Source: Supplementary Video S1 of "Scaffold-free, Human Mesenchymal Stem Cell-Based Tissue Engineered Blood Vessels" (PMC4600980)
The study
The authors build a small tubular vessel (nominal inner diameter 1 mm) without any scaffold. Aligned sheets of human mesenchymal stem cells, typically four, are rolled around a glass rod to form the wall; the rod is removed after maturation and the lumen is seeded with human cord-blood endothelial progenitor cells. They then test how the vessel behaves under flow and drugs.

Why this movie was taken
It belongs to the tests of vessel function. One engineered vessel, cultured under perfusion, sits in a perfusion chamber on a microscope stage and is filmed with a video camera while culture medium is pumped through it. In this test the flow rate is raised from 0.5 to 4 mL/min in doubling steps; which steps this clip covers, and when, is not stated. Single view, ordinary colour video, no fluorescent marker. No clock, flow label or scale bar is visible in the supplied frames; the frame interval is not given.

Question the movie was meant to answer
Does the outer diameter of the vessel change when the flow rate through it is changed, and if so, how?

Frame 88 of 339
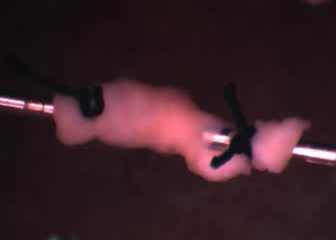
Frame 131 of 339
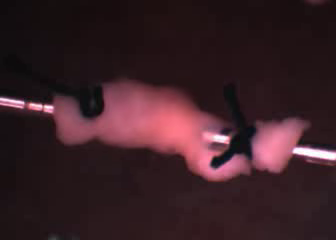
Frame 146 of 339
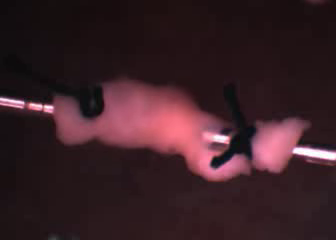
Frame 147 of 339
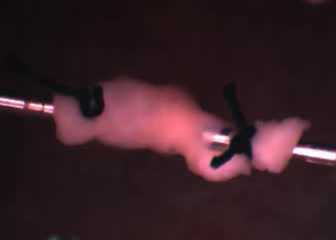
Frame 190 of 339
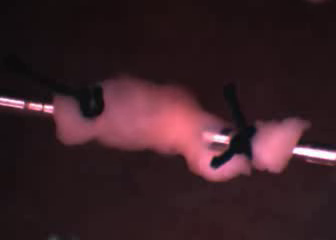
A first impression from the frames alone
Three sustained widenings are out of proportion to the presumed flow steps: the middle one is largest. Seen: the free wall widens in three held steps of about 1.5%, 6% including its slow tail, and 3%, beginning near frames 59, 146 and 241. Inference: if these mark 0.5 to 1, 2 and 4 mL/min, the gain per added mL/min is about 3%, 6% and 1.5%, so apparent compliance rises and then falls. If outflow resistance is fixed and flow is laminar, pressure should rise roughly in proportion to flow, so a simple linear elastic tube would widen most at the last step. A response set by each doubling would give equal steps. A sigmoid fits neither. It could come from slack tissue being taken up first, then a soft range, then collagen stiffening. It could also come from dilator signalling with a threshold and a ceiling. The flow assignment is unconfirmed.

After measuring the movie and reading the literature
Lab-grown vessel widens in three unequal steps
One lab-grown vessel, in one film without a pressure or flow record, widened in three held steps with the middle one largest; the paper already tabulates that order, and why the steps are unequal cannot be tested here.

The cause of these steps cannot be tested here. There is one vessel and one film, with no pressure or flow record and no vessel with its endothelium removed or nitric oxide blocked. What follows separates what is seen from what is guessed.

Seen: the free wall widens in three held steps. The middle step is largest in 8 of 8 edge definitions and at 93-100% of positions along the wall. Typical sizes are 1.6%, 5.6-6.0% and 1.7-2.1%, against baseline scatter of about 0.05 px in 51-52 px. Cannulas, cuff and background stay still, and the jump at frame 300 is a video refresh. The reader's third step of 3% is not secure: it spans 0.7-3.5%, because the upper edge softens and the wall dims.

The paper already prints the pattern. Figure 3A lists 4.7, 5.3 and 2.9% for the three doublings. With those means, gain per added mL/min only falls. In this vessel, if the steps are those doublings, it rises and then falls in 8 of 8 definitions. The reader's arithmetic therefore holds for this film, but rests on one vessel's small first step.

Whether the wall produced that rise is doubtful. A pink glint off the vessel shifts at the same three onsets, unevenly: its shares fit neither flow-proportional nor equal steps. Per unit of glint, the fall at the last step survives in 24 of 24 combinations of edge and glint measure. The early rise is clear in 5, reversed in 3 and undecided in 16. Against my reading, the glint is unidentified, leaves the frame, may be vessel light, and does not creep in fixed proportion to width.

My best guess, at about 50%, is passive stretching by unequal mechanical input, with stiffening or a ceiling at the end. Related vessels had inlet pressures of 9.5-20 mmHg and calculated expansion of 2.8-4.9%, so the size is plausible. The main rival, at about 30%, is slack being taken up before stiffening; the supplement's deeply folded wall favours it. Nitric-oxide dilation with a threshold and ceiling remains possible. Standard tests hold central pressure while flow changes; the Methods passages read describe no such control.

All four figures and the supplement were opened; only Figure 3A shows this experiment. What is left as new is a small first step in one vessel. A pressure trace, or the same steps without endothelium, would settle the cause.

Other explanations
1. Wall slack taken up, soft range, then stiffening at true 1:2:4 steps: about 30% (raised). For: rise then fall per mL/min in 8 of 8 definitions if the doublings hold; Supplementary Fig S1 shows a deeply folded wall and loose layers, as slack take-up would need. Against: uneven off-vessel glint; the published mean first step is 4.7%, giving only a fall per mL/min.
2. NO dilation with threshold and ceiling: about 10%. For: NO rises and flattens at 4 mL/min. Against: abrupt first phase with coincident off-vessel change. Untested: no blocked or denuded vessel for diameter in the passages read.
3. Steps are not the doublings, or the clip is edited or sped up: about 10%. For: no label or clock; readings were typically taken 5 min after a change. Against: exactly three steps, holds of about 87, 94 and 99 frames.
4. Codec, focus or camera drift as the whole cause: under 2%, though edge softening distorts sizes.

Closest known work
PMC4600980 (source; opened): nearest; prints three unequal dilations, middle largest. Left over: this vessel's first step is about 1.6% (1 vessel) against a 4.7% mean.
PMC4757887 (opened, passages): related collagen-gel vessels and similar stereoscope; inlet pressure over the same flows and calculated wall expansion of 2.8-4.9%; no stepwise flow-diameter curve in the passages read.
PMC12247934 (opened, passages): stepped pressure, diameter plateaus in mouse arteries; pressure set, not flow.
PMC9014203 (opened, passages): opposed reservoirs change flow at constant central pressure, the control not described here.
PMC4609342, PMC7883808, PMC11589060: search results only, not opened.

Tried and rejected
Camera or stage movement: rejected, rigid parts still. Codec staircase as whole cause: rejected, refresh changes width under 1%. Vertical-column widths at fixed red thresholds: dropped, strongly threshold dependent. Thresholded area: biased by wall dimming. Pump pulsation as a flow marker: nothing clear beyond the 3-frame duplication, rms 0.03-0.05 px. Uniform dimming of the glint: fits worse than a shift. A glint reading that removes the rise under every definition: not obtained; 5 of 24 keep it.

